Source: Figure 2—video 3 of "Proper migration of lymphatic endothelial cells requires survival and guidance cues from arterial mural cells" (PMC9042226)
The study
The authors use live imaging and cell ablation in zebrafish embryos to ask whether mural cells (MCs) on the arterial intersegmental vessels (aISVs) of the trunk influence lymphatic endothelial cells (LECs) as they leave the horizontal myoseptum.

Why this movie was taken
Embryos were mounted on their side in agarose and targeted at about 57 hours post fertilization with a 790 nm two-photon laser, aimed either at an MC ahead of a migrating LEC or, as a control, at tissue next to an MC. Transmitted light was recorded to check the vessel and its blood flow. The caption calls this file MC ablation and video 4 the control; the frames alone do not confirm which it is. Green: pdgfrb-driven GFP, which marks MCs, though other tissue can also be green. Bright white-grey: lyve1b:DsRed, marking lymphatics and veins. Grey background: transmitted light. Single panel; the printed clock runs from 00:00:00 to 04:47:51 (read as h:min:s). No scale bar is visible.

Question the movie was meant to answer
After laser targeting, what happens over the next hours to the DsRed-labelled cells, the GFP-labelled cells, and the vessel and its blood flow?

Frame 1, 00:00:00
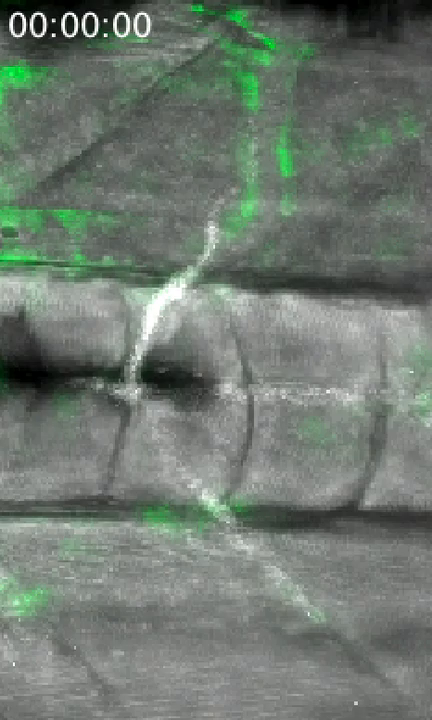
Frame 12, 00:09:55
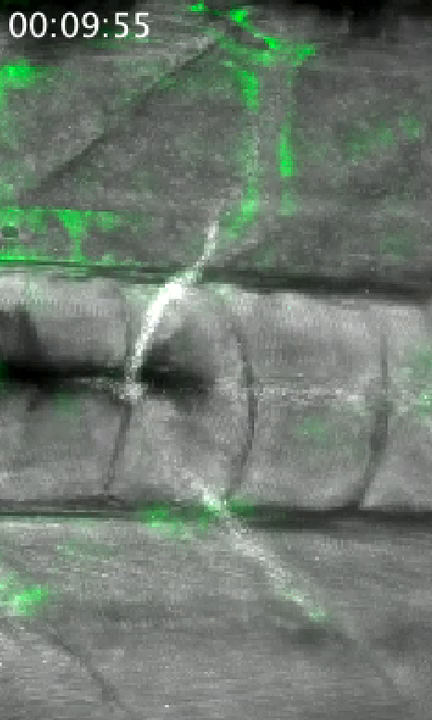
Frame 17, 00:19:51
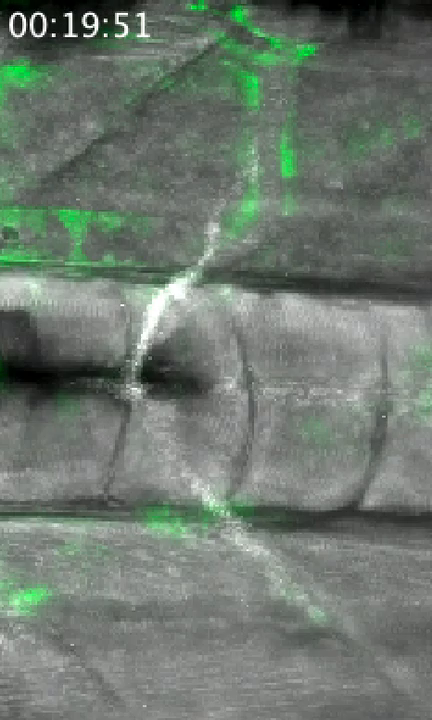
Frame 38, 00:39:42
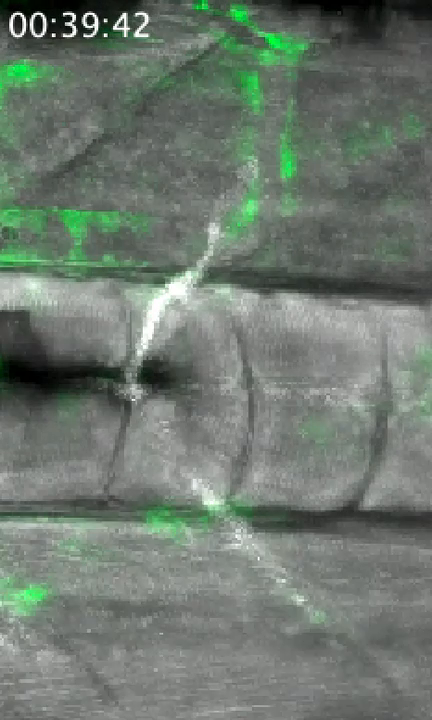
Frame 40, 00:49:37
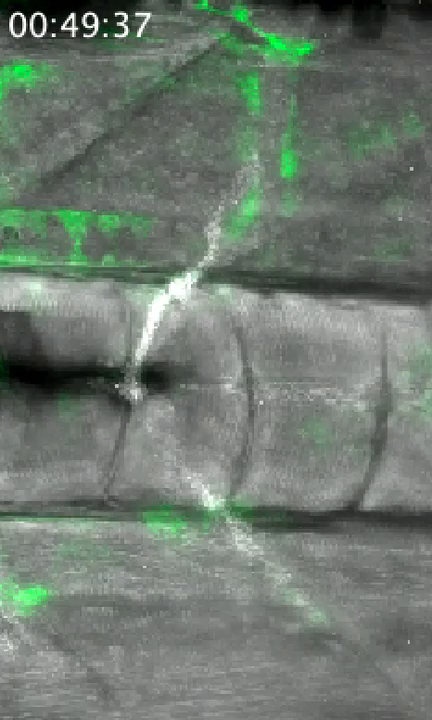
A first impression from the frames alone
A file captioned MC ablation shows persistent MCs beside the LEC and successful dorsal extension. The lowest and far-side MCs remain and brighten, no lesion or fragmentation is seen, and the LEC climbs to the dorsal trunk. That is expected of a control. The notes match this embryo to a fluorescence-only file labelled control, so the video 3 and 4 labels may be swapped. The alternative is that a target was destroyed before the first frame or is hidden under DsRed and that the LEC advanced anyway.

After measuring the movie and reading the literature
Ablation movie is really the control embryo
The zebrafish film captioned as showing laser removal of vessel-supporting cells is printed in the paper's own figures as the control, and its partner film as the ablated case, so the lymphatic cell's normal climb is expected and two captions or files seem to be switched.

What could not be tested comes first. No pre-laser image of this vessel was found, since Figure 2E shows others, so the laser target is known only from the authors' labels. Their 2023 Correction could not be opened.

The first reader noticed that a movie captioned as mural-cell (MC) ablation looks like a control. In this one movie that holds. All three GFP-positive cells beside the artery remain visible and no lesion is seen. The DsRed cell reaches the dorsal trunk; in video 1, the fluorescence-only file of the same vessel, its tip moves from about row 51-63 to row 25 of 222. The brightening deserves no weight: two of three cells brighten, and green patches elsewhere rise more.

Video 4, captioned control, behaves in the opposite way. Its lymphatic tip stays put and GFP along the artery falls from 20.9 to 6.2. This is not a clean signature by itself, since reference cells also fall by about half and bright green cells just ahead of the tip mostly persist.

The paper's figures settle the labels. Figure 2-figure supplement 2A prints this vessel, transmitted light included, under 'Control' at three of three times, and the video 4 vessel under 'Ablated' with arrowheads on the ablation sites. Those times equal printed clocks 01:19:24, 01:59:06 and 03:38:22, and the frames correspond by eye. Figure 2F uses the same two vessels and labels.

Image matching agrees. Video 1, captioned control, matches this movie in green (0.89-0.94) and not video 4 (0.28-0.33) or unrelated video 5 (0.23-0.26); its best-matching time follows the expected order in 11 of 11 samples. Video 2, captioned ablation, matches video 4 in DsRed (0.63-0.72) and not this movie (0.22-0.28) or video 5 (0.29-0.34). Three weaker results are on record: video 1's DsRed matching does not discriminate, video 2's green margin is narrow, and video 2 does not align in time with its partner, whose scene hardly changes.

Only the captions of videos 3 and 4 disagree with the rest. That they, or the uploaded files, were exchanged is inference, at about 97%. A true ablation with a hidden target remains at about 2%.

The movie therefore neither weakens nor extends the claim that mural cells help lymphatic migration. The consequence is practical: reusing these two files by caption would reverse the result. It is a curation error of little biological interest.

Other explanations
(a) True ablation, target gone before frame 1 or hidden under DsRed, and the LEC advanced anyway: about 2%. The decisive test, a pre-laser image with marked target, cannot be run; Figure 2E before/after shows different vessels by eye. Against it: the authors label this vessel Control in 2 of 2 figures and 1 of 1 fluorescence-only video, without ablation arrowheads. (b) Videos 3-4 are right and Fig 2F, figure supplement 2A and videos 1-2 are all wrong: about 1%; needs coordinated errors and would reverse Fig 2H. (c) The main movie is a look-alike of the control: excluded by GFP correlation and time alignment.

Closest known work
PMC9042226 (source; the only paper opened): same vessel shown as Control in Fig 2F and Fig 2-supp 2A; what is left as new is only the disagreement with the captions of videos 3 and 4. PMC10259975 (authors' Correction): tried, not available, content unknown. PMC11220022 and PMC8537713: search results only, not opened; about zebrafish mural or supporting cells, not these files.

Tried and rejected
MC brightening as biology: 2 of 3 cells only, and unrelated green patches rise more. DsRed matching of video 1 to main: no better than to unrelated video 5. Time alignment of video 2 to video 4, by GFP and by DsRed: failed. High-threshold (90) tip tracking in video 1 and automatic tip tracking in video 2: jumped between fragments, not used. Figure 2E as the pre-laser image: different vessels. Opening the Correction: not available. Blood flow was not measured.

